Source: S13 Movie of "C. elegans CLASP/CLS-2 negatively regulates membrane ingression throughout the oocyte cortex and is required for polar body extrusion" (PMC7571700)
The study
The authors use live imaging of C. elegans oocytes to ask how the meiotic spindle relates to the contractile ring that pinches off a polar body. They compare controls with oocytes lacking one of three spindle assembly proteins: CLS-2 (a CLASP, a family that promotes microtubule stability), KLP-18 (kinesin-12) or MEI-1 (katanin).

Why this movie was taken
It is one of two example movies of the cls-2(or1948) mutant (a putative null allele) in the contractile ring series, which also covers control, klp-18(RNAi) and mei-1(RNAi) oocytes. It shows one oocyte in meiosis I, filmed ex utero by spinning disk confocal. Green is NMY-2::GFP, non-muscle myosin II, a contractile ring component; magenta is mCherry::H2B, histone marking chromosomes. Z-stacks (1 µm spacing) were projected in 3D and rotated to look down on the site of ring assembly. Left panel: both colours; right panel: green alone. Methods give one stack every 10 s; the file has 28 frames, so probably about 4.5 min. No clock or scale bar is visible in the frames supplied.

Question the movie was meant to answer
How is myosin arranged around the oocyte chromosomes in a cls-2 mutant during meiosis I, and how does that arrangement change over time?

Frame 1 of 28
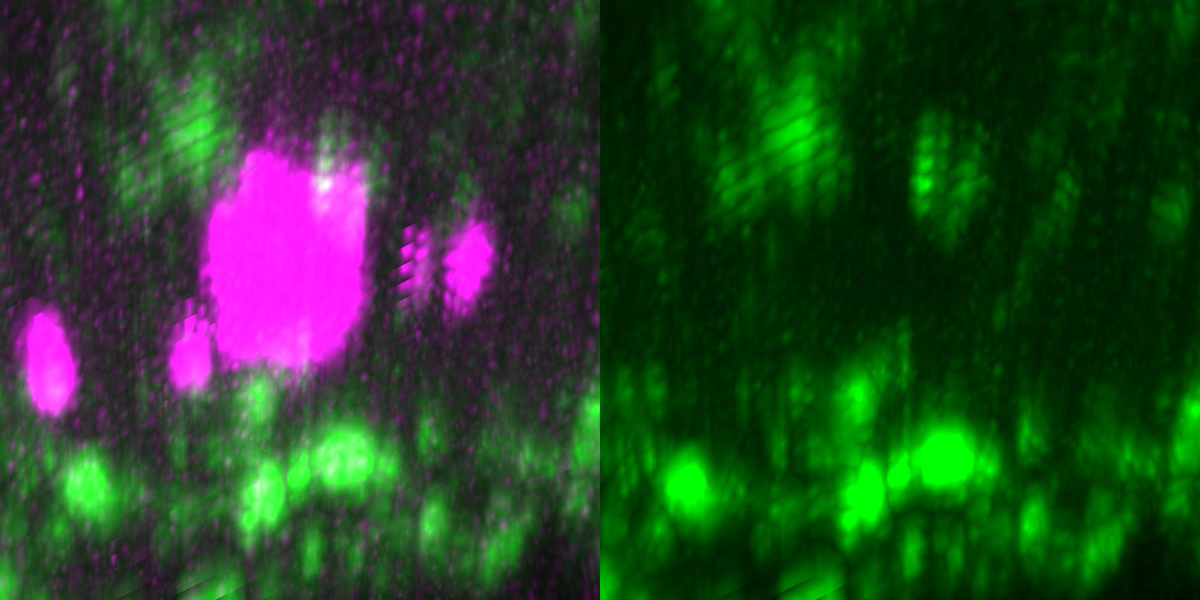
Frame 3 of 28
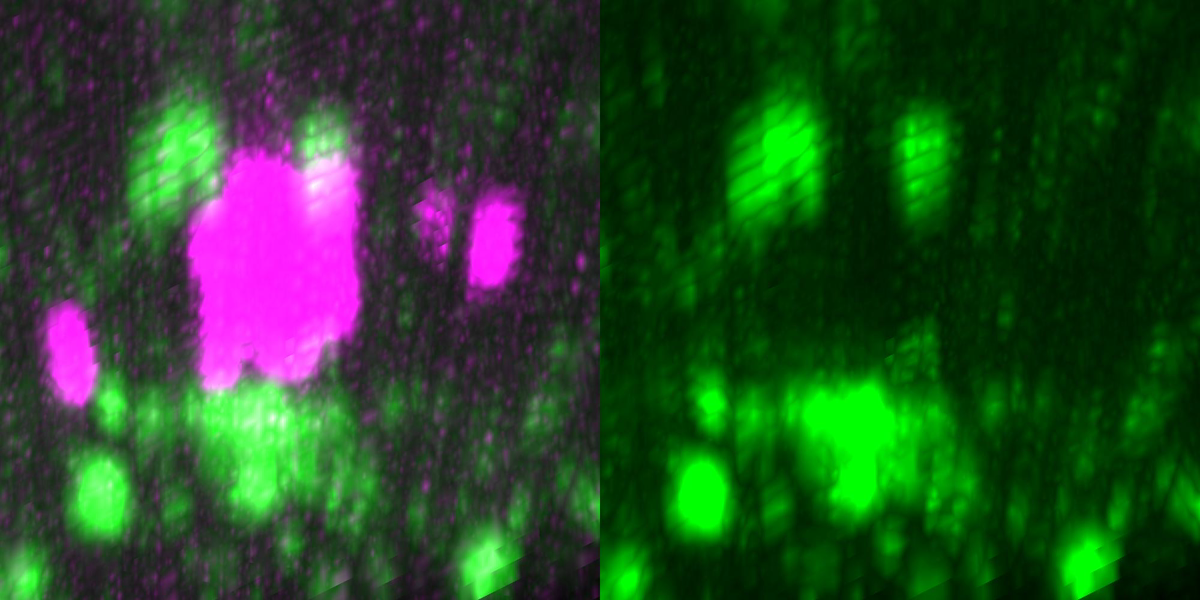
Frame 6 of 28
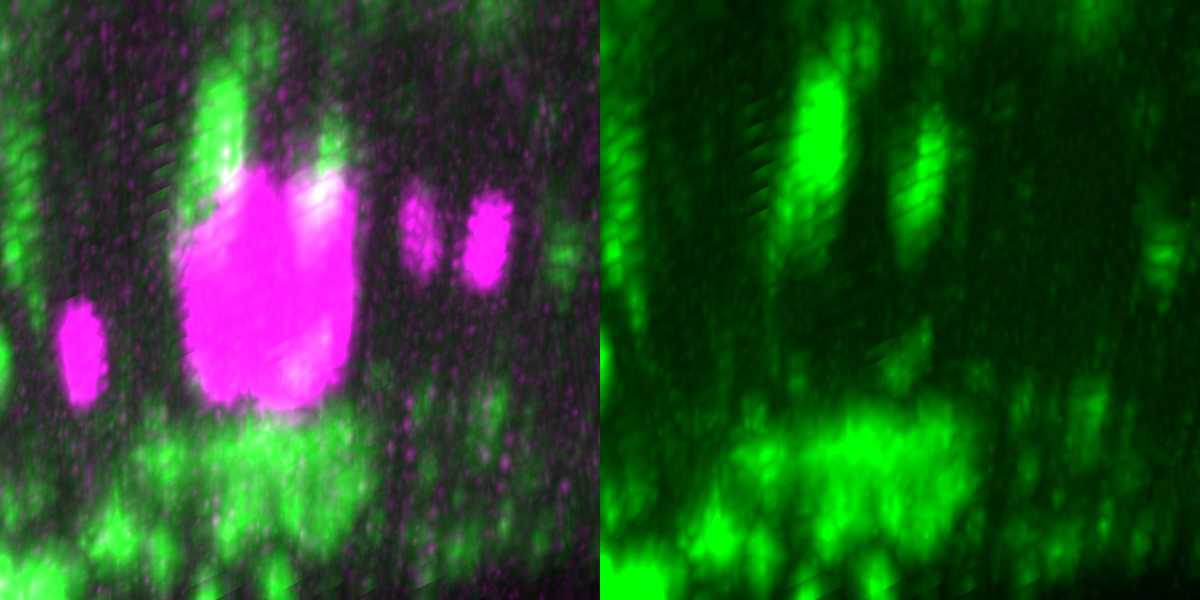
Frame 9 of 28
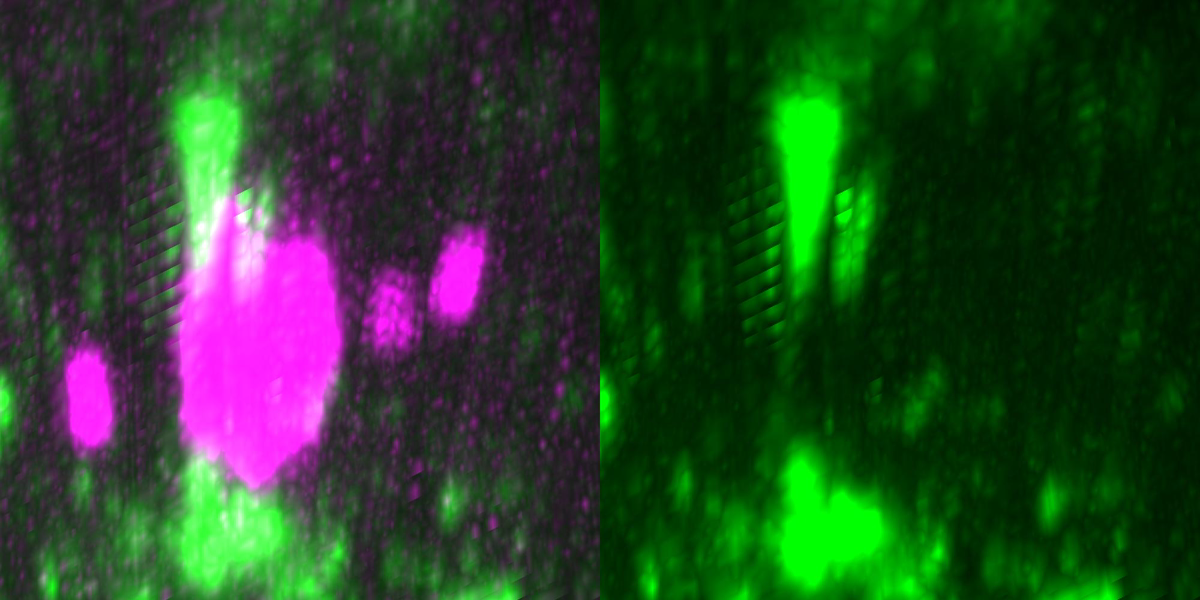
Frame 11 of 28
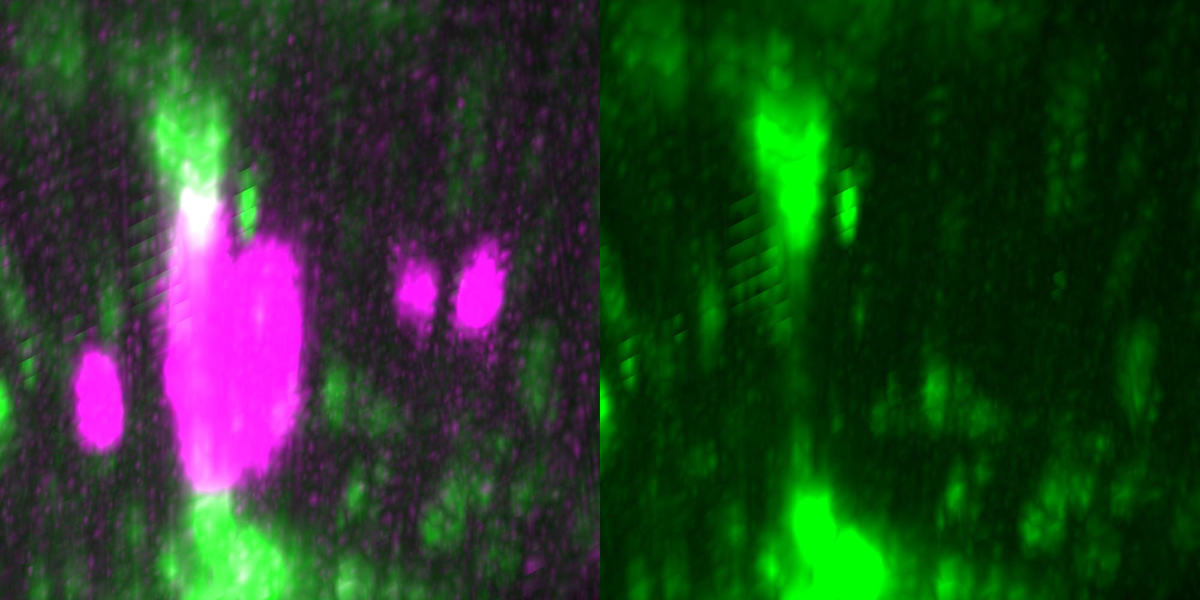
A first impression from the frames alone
The paired outlying chromosomes draw steadily apart, roughly doubling their spacing. Seen: by eye, centre-to-centre spacing is a little over one body-width at the start. It is clearly wider by frames 14-20 and about twice the starting value by frames 25-27. The body nearer the mass stays roughly in place while the outer one moves outward, mostly after frame 20. The notes call these bodies 'apart' or 'holding position' and miss this trend. Inference: they could be two homologs of one bivalent separating although the bulk chromatin does not undergo orderly anaphase. Chromosome release would then proceed without a working spindle and give an internal anaphase clock for the myosin events. Alternatively, they are two unrelated bodies carried apart by cortical flow, or their separation is rotating from depth into the projection plane.

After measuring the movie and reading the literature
Separating dots are probably stray sperm, not chromosomes
In one mutant worm egg, two small histone dots beside the chromosomes roughly double their spacing on screen, but similar dots lie beside the chromosomes in 5 of 10 normal eggs, so they are more likely stray sperm than a chromosome pair parting; their depth, which would settle it, could not be tested.

The test that would decide this, whether the two bodies lie inside or outside the oocyte cortex, cannot be run: the movie is a rotated projection without depth or membrane. What follows is therefore one measured pair in one oocyte and an inferred identity.

Seen: the gap between the two H2B bodies grows from 50 px in frame 1 to 115 px in frame 28 (rho 0.91), confirmed by a second segmentation. It is not steady; it returns to 54 px at frame 12 and then widens. In that late phase the outer body shifts 68 px, whereas the inner body, lone left outlier and a myosin punctum shift 16-23 px. Earlier, the references disagree. Sliding, shape change and parallax all remain possible causes.

Identity: the first reader took the outliers for mutant chromosomes. The useful comparison is control oocytes in the same projected view. By eye, 5 of 10 controls in S7 Fig have similar small bodies beside the main mass before or during segregation, and these oocytes then separate two masses normally. One of 9 klp-18 oocytes has about ten such dots besides its mass, more than six bivalents could provide. In S24, panels of all three oocytes hold 21-45 small dots. The Methods mention adjacent sperm, and the lab's later paper removes sperm-associated signal. I therefore infer, at about 0.8, that this pair is sperm or similar debris.

Evidence against: outliers are not universal. The other five S7 controls show none clearly, and the S11 control has none in 39 of 40 frames. Relative size does not separate sperm-like dots from a chromosome body in mei-1 oocytes. I could not find this oocyte in a full-field image. Real stray oocyte chromosomes remain possible, about 0.12.

The narrower homolog claim is weaker still. The two bodies have unequal projected areas in all 26 measurable frames, although depth may contribute; the gap reversed midway; and the authors report that late cls-2 separation occurred only with an ingressing furrow. No doubling of an isolated chromosome pair was demonstrated in the five other movies opened.

Nearest paper opened is the source itself: Fig 4B shows this oocyte and both bodies without comment. Only the spacing curve is new, and it should not be used as an anaphase clock. Cause of movement is untested, and the conclusion covers this pair only, not every outlying body in cls-2 oocytes.

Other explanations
1. Homologs of one stray bivalent in anaphase (about 0.04). For: the spacing doubles before the authors' t = 0. Against: unequal projected areas (26 of 26 frames, but depth may contribute), reversal at f12, and the authors' statement that cls-2 chromosomes separate only with a pushing furrow. Cohesin, tubulin and membrane tests cannot be run.
2. Two unrelated stray oocyte chromosomes (about 0.12). For: chromosome-like size; cls-2 chromosomes are disorganised. Against: similar outliers in 5 of 10 controls.
3. Other, including one chromosome plus one sperm (about 0.04).
Separate question, cause of widening: rotation/parallax is compatible with any identity and not excluded. Inner, left and NMY-2 references shift alike while outer does not, but depths are unknown. Cortical flow is likewise untested: one persistent punctum is not a flow field.
Tracking noise alone: rejected, 65 px versus about 5-15 px jitter.

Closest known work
Nearest: PMC7571700 (source, opened): same oocyte in Fig 4B; failed segregation and furrow-pushed separation described; outliers not measured. What is left as new is only the spacing measurement of one pair, with no supported biological meaning.
PMC10569601 (opened, passages): same lab; separation fails in cls-2; H2B-based surfaces used to remove sperm-associated signal; the passages read do not describe a separating pair.
PMC10005782 (opened, passages): cites CLS-2 as essential for spindle assembly, segregation and polar body extrusion; the passages read contain no stray-pair analysis.
PMC5684144, PMC10329006, PMC6679583: search abstracts only, not opened.

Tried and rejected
Noise as the whole cause (two segmentations agree). Uniform magnification (left-outer horizontal distance 419 -> 430 px, although it dips to about 370 px between). Size as sperm/bivalent discriminator: inconclusive. Close-pair statistics in S24: 3 pairs with uncertain identities, not used as evidence. Absence in control: came out mixed, 0 in 39 of 40 frames of S11 but present in 5 of 10 S7 oocytes. Matching S13 to full-field panels: no match made. Search for a direct description of sperm on ex utero oocytes: none found.

